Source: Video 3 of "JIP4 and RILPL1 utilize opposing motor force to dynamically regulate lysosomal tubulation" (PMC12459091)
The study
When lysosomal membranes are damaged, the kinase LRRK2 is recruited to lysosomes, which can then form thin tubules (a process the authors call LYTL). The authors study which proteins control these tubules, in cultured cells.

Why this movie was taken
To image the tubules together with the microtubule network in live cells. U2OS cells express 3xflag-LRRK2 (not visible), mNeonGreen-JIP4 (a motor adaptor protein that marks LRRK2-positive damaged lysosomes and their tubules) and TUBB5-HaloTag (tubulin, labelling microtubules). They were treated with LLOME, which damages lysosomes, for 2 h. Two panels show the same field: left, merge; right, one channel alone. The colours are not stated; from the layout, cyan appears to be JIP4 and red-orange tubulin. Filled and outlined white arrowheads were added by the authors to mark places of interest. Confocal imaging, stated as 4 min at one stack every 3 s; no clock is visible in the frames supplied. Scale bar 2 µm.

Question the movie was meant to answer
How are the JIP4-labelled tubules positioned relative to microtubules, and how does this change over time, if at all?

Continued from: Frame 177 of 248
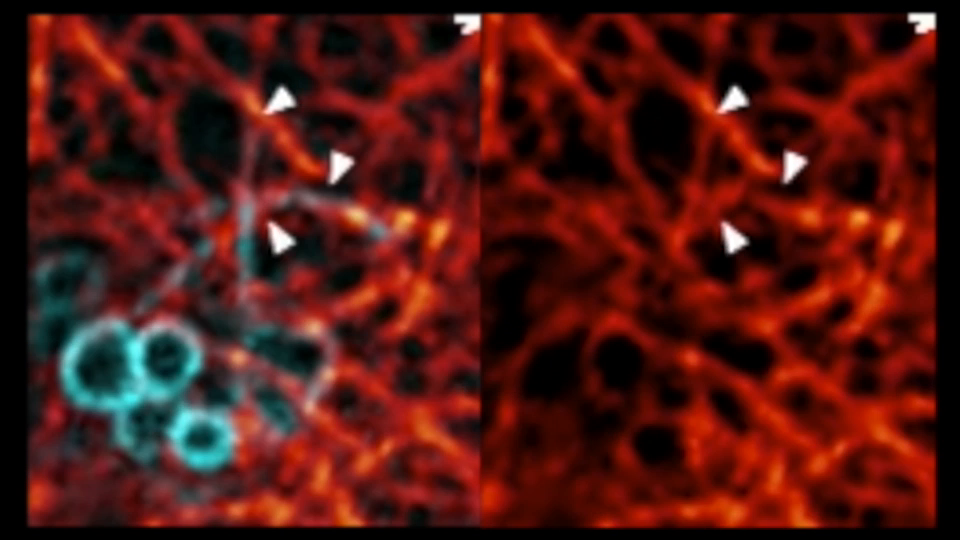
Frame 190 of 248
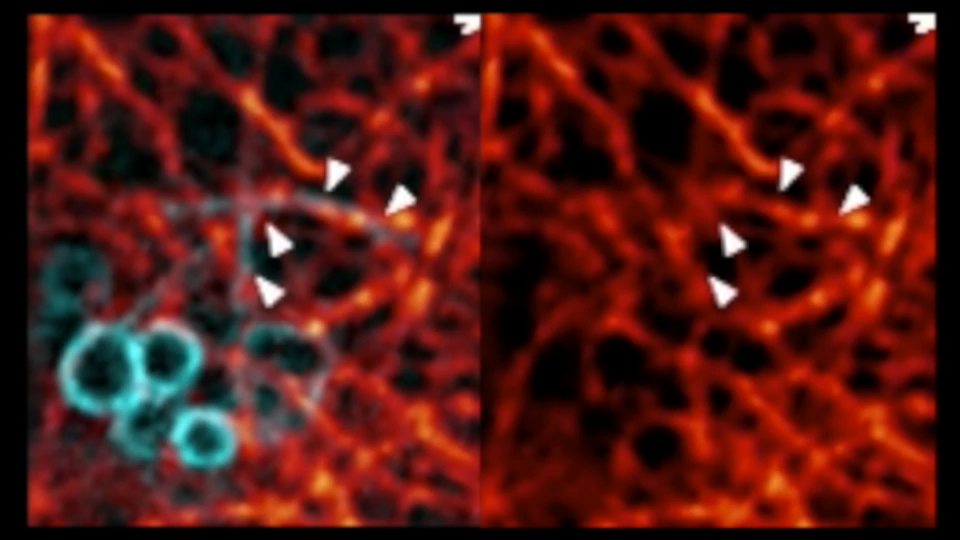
The JIP4 tubule extends in two opposite directions in one step, about 3 s. The side branch grows farther out, its new tip still to one side of the bright tubulin spot and now nearly reaching the next bright microtubule. A free tip would not be expected to grow outward steadily by itself, so motors may be pulling it along a microtubule too faint to resolve; this makes a free tip less likely. Membrane sliding outward or tilting into focus could also lengthen it.

On the opposite side, the JIP4 arm lengthens well away from the stem and becomes continuous with the side branch, over only patchy tubulin. Behind the growing tip, JIP4 meets the bright track at one segment but lies slightly to one side along much of the arch. The far arm fades, by defocus or movement of coat and membrane elsewhere. The stem, newly marked by the authors, persists with little tubulin along it, so unsupported membrane still connects the extending parts.

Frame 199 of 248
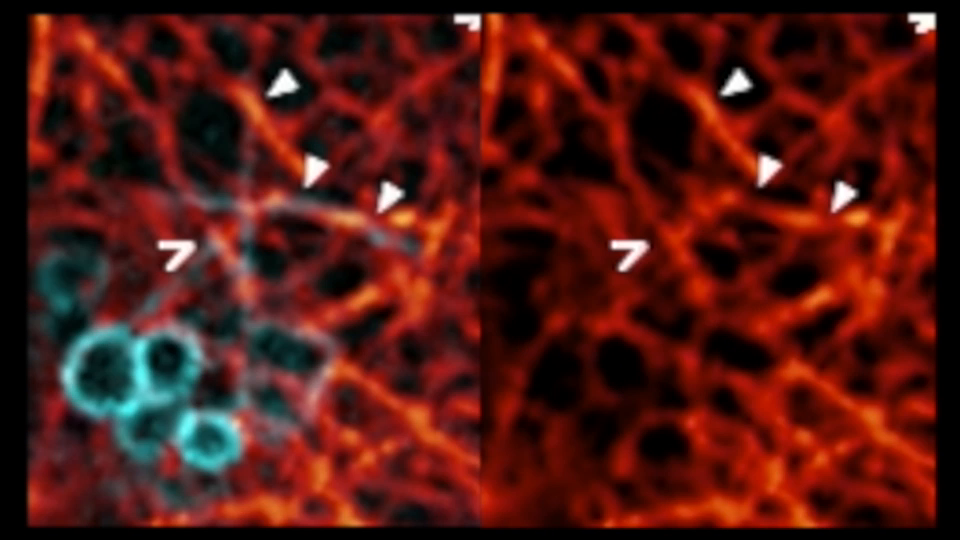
The JIP4 tubule keeps its side branch extended while its stem is drawn aside and a new JIP4 stretch appears beside it. In the first step, about 3 s, the lower stem bulges toward the neighbouring tubulin junction. In the second, the stem is straighter, but JIP4 now also runs from it along the oblique microtubule to a bright spot, which the authors mark with an outlined arrowhead. Membrane has probably been pulled off the stem along this track. The thin strand from the bright lysosomes ends at the same spot, so it may instead have turned onto the microtubule when it reached it.

The side branch's middle lies slightly off its microtubule in the first step and overlaps it in the second. The tip holds its reach beside the bright tubulin spot, first as two JIP4 spots and then more continuous; uneven coating or movement through focus fits this better than scission.

In the second step the far arm becomes clearer up to the bright oblique microtubule, crossing rather than following it. Track contact is thus probably local, linked by unsupported membrane.

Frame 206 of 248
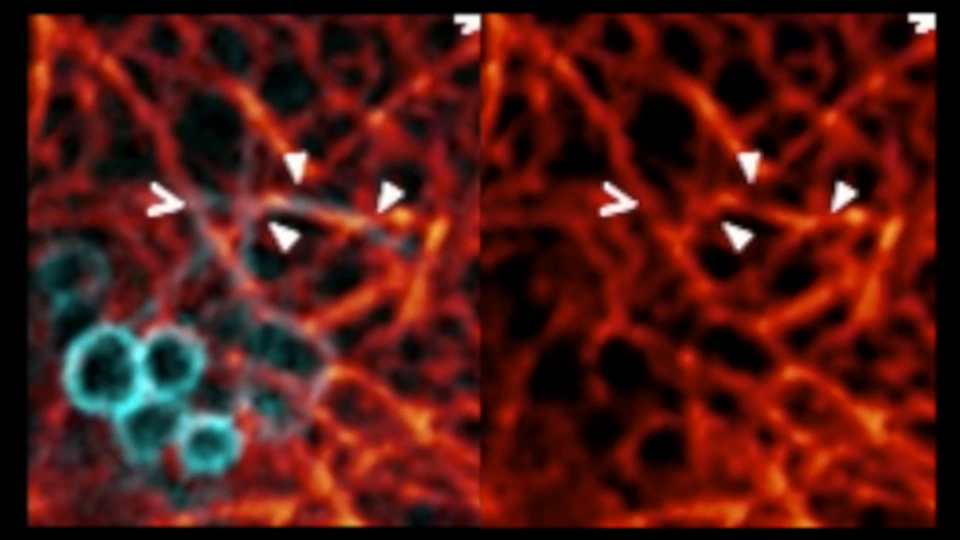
A JIP4 tubule lengthens along the oblique microtubule while the side branch stays extended. One step, about 3 s, brings the change. JIP4 now runs in a nearly straight line from the stem's base, past the spot where it ended before, up to the arm opposite the side branch, and the authors move their outlined arrowhead to this end. Its lower half lies on bright tubulin, so motors have probably drawn membrane along that track. The thin strand from the bright lysosomes meets this line partway and at a different angle; whether the strands join or only cross at different depths cannot be told. Meanwhile the outer part of the opposite arm fades, by retraction, transfer of membrane to the oblique tubule or loss of focus.

Along the side branch, JIP4 remains continuous where tubulin thins just beyond the branch point, now flanked by arrowheads, and meets its track farther out. The tip keeps its reach beside the bright tubulin spot. The large lysosomes barely move, so the rearrangement is local to the tubules.

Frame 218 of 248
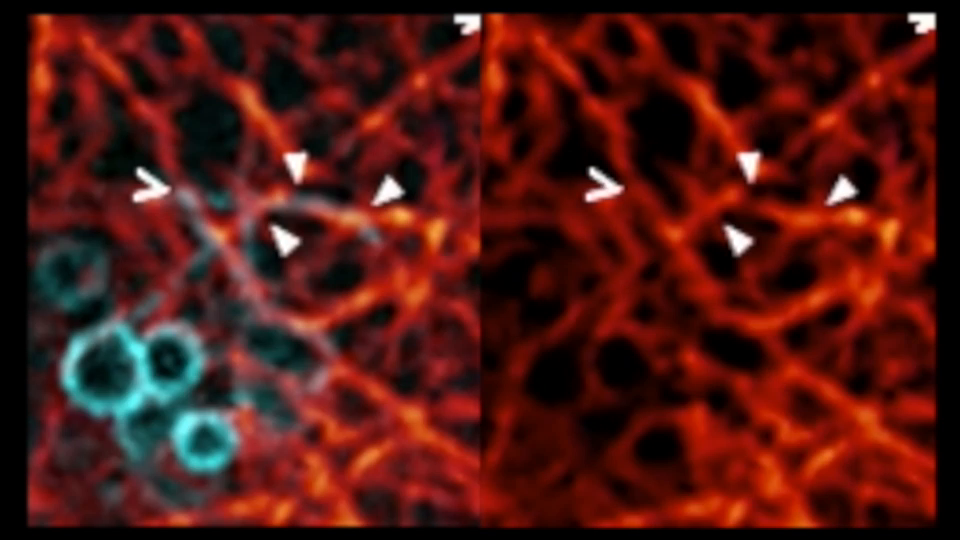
The lysosomal tubules redistribute in one step, about 3 s: the oblique tubule strengthens along its microtubule while the side branch withdraws. JIP4 becomes a clear, nearly continuous line from the stem's base to a bright knob at its end, and the authors keep their outlined arrowhead on that end. Its lower half overlaps tubulin, while its upper half runs slightly beside it. JIP4-linked motors may have drawn membrane along this track. The opposite arm shrinks to a short piece apart from this line, so the contact I suggested last time was either brief or only a crossing.

The side branch's tip pulls back by about a fifth of the branch and curves to one side of its track, while tubulin continues brightly outward, so loss of the microtubule does not explain the withdrawal. The branch's middle arches slightly off the tubulin line, again suggesting local contacts. Withdrawal of one arm as another gains JIP4 could reflect membrane shared between them. The far arm fades and a weak lysosome in the cluster dims too, so focus may contribute.

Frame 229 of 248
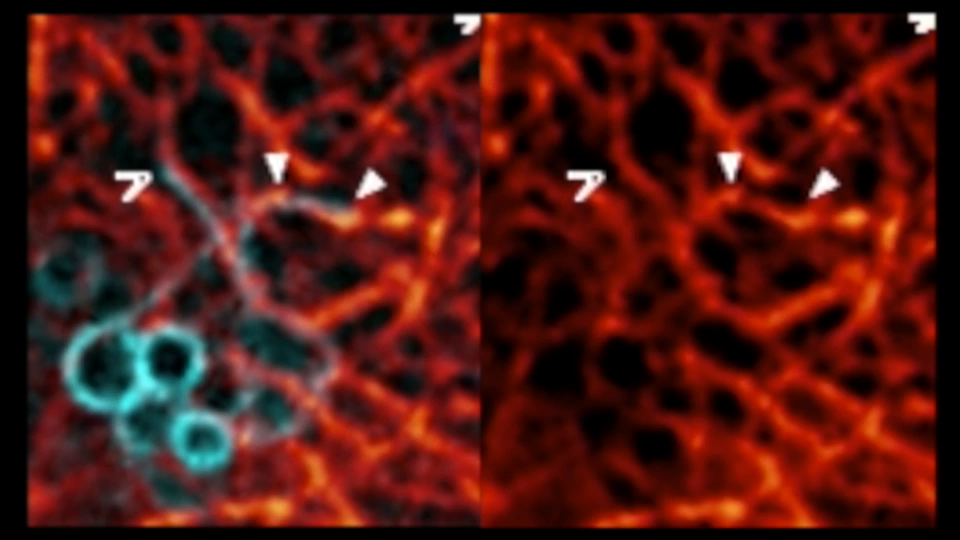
The lysosomal tubules extend along the oblique microtubule while the side branch withdraws onto another. There are two steps of about 3 s each. In the first, the oblique tubule's tip advances, and the side branch loses the free tip that curved off its track. The branch's new end lies at bright tubulin, and tubulin continues outward, so membrane probably recoiled to a contact where JIP4-linked motors hold it. Behind it, JIP4 still arches slightly to the outer side of the track.

In the second step the side branch holds its length, while the oblique tubule lengthens further and becomes smoother and brighter. Overlap with tubulin is closest near the crossing and looser toward the tip. Motor pulling fits this, though sharper focus may contribute.

The thin strand from the bright lysosome's rim still reaches the crossing, with little tubulin along much of it. The oblique tubule's own line, however, runs on through the stem's base toward the rim of the weakly coated lysosome. Either lysosome could supply it; a crossing without membrane continuity would look the same.

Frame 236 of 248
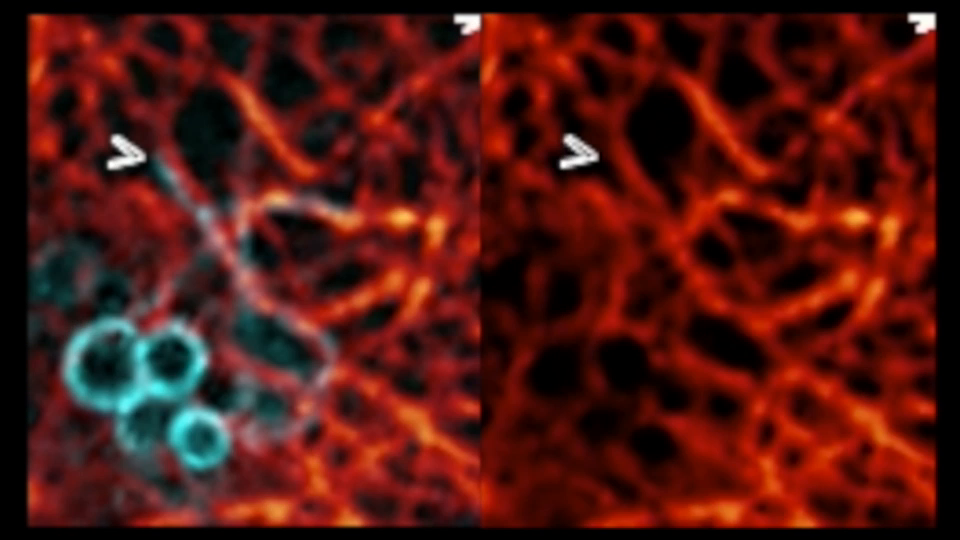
The JIP4 tubules pause: the oblique tubule reaches barely farther, and the side branch keeps the shortened length it has held since its recoil. One step, about 3 s, separates the states. The oblique tubule's outer part runs beside the tubulin line, and overlap is close only nearer the crossing. JIP4-linked motors there could push membrane outward, or the tip may ride a track too faint to see. A brighter JIP4 spot now sits midway, perhaps gathered coat or membrane.

The side branch ends at bright tubulin as before, with its middle still slightly to one side, which supports the contact that I proposed stopped its recoil. Toward the stem its support improves: a tubulin line now also lies along the upper stem and curves into the arch, where earlier stacks showed little. The microtubule may have moved to the membrane or grown along it.

The thin strand from the bright lysosome becomes fainter while the oblique tubule persists. That would weaken it as a supply route, but a nearby weak ring also blurs, so defocus may hide an intact link.

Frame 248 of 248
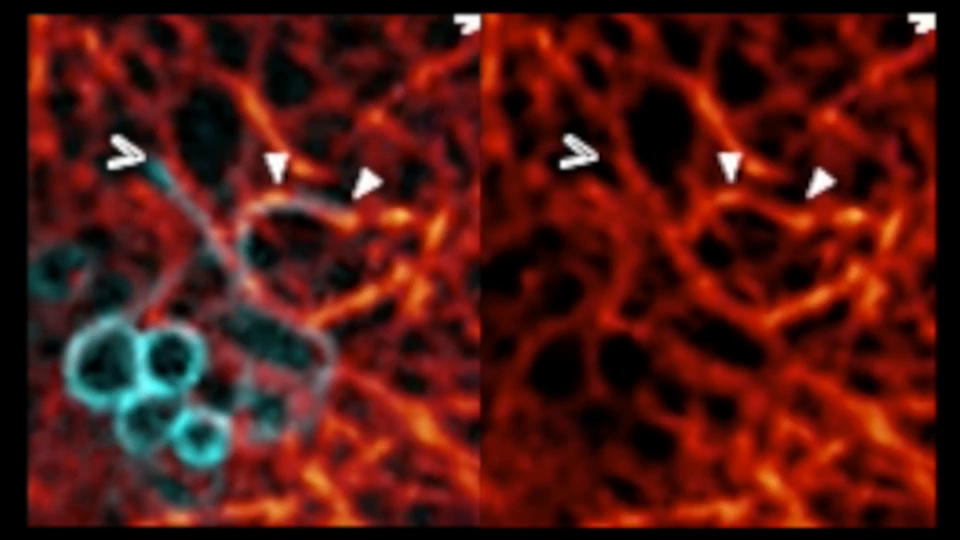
The JIP4 tubules keep most of their reach with only partial track contact, and their fit to the microtubules barely changes. One step, about 3 s, brings the final state. Between the authors' filled arrowheads, the side branch's JIP4 still runs along the outer side of the tubulin line where the track dips, while the two meet closely nearer the branch point and along the upper stem. This arrangement has lasted several stacks, so a few contacts seem enough to hold the shortened branch, whose tip draws in only slightly.

The oblique tubule's tip stays put beside its track. Its midway JIP4 spot is gone without the tip brightening, so the gathered coat or membrane probably spread along the tubule.

The thin strand from the bright lysosome is clear again almost to the crossing, as a weak ring sharpens, so its fading last time was probably defocus. That lysosome remains one plausible source.

Across the movie, alignment is partial and changes within seconds; motor attachment fits this, but the movie cannot identify the motor.

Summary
LLOME has damaged the lysosomes, and JIP4 coats their swollen membranes and thin tubules. From other work, JIP4 recognises LRRK2-phosphorylated Rabs (PMC12393467) and can bind kinesin-1 and dynein–dynactin (PMC6831827). The file shows 25 stacks, each repeated several times; at 3 s each this is about 72 s of cell time, only part of the stated 4 min.

At frame 62 the tubule is already branched, with its side branch overlapping a microtubule distally. The side branch creeps outward by about a fifth over ten stacks (30 s), its tip gradually diverging from the bright track, then loses about a third of its length in one 3 s step (frame 147). It regrows over the next 15–20 s, again with an off-track tip (to about 190–199), and withdraws once more by about two fifths (206 to 220), then holds. A second tubule grows from the bright lysosomes toward the stem, first as a spot (108), then a strand (154–166). A third, oblique one extends from the stem's base along a microtubule (199 to 229) and then pauses. The bright lysosomes only drift, by about a quarter of their width. Motors probably pull at local, changing contacts against membrane tension, but neither force nor motor is visible.

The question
The movie answers this partly. JIP4 tubules lie along microtubules over some stretches, cross others and elsewhere have little tubulin beneath them, and this changes between stacks. Frame 106 shows a nearly continuous track under the side branch; frame 136 shows overlap midway but a diverging tip; frame 147 shows tubulin continuing beyond a shortened tip; frame 248 shows the branch partly beside its track. Across the movie, the small sideways shifts of the branch correlate with those of its own microtubule (rank correlation about 0.5) but not with an unrelated one, nor when the stacks are mismatched in time. This argues against chance overlap, although local flow could move both. Alignment is therefore partial and changeable, and attachment is likely but inferred. Dense microtubules, focus changes and possible channel offset limit the finer claims. This cell has no microtubule-free comparison; in the study's companion recording, a detached JIP4 piece in a nocodazole-treated cell stays close to its lysosome for 4 min, whereas the untreated tubule sheds pieces that move off within seconds. That fits a need for microtubules, from one cell of each.

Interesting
The side branch grows slowly and withdraws abruptly, twice, while its nearby microtubule remains (147; 206 to 220). Both times the lost part was the stretch that had left the bright track, and the new end stopped at bright tubulin. This suggests reversible motor engagement against tension, with loss of grip at the tip triggering recoil. I am confident in the length changes, less in the cause. Acute dynein or kinesin inhibition, with a plus-end marker for polarity, would test it.

The arch near the branch point persists where tubulin thins (115 and 154). Sparse contacts may suffice, or another structure, such as ER or actin, may support it. I have moderate confidence in persistence and low confidence in the support. Faster volumetric imaging with ER or actin labels, and local laser cutting to look for recoil, would help.

The oblique tubule gains JIP4 as the side branch and the arm opposite it shrink (206 to 229), so arms may compete for shared membrane. Its line runs through the stem's base toward a weakly coated lysosome, and it also meets the strand from the bright lysosomes. Its growth is fairly certain; its source and continuity are not. Super-resolution membrane imaging, or photoactivating a membrane marker on one lysosome, would show whether membrane is shared.

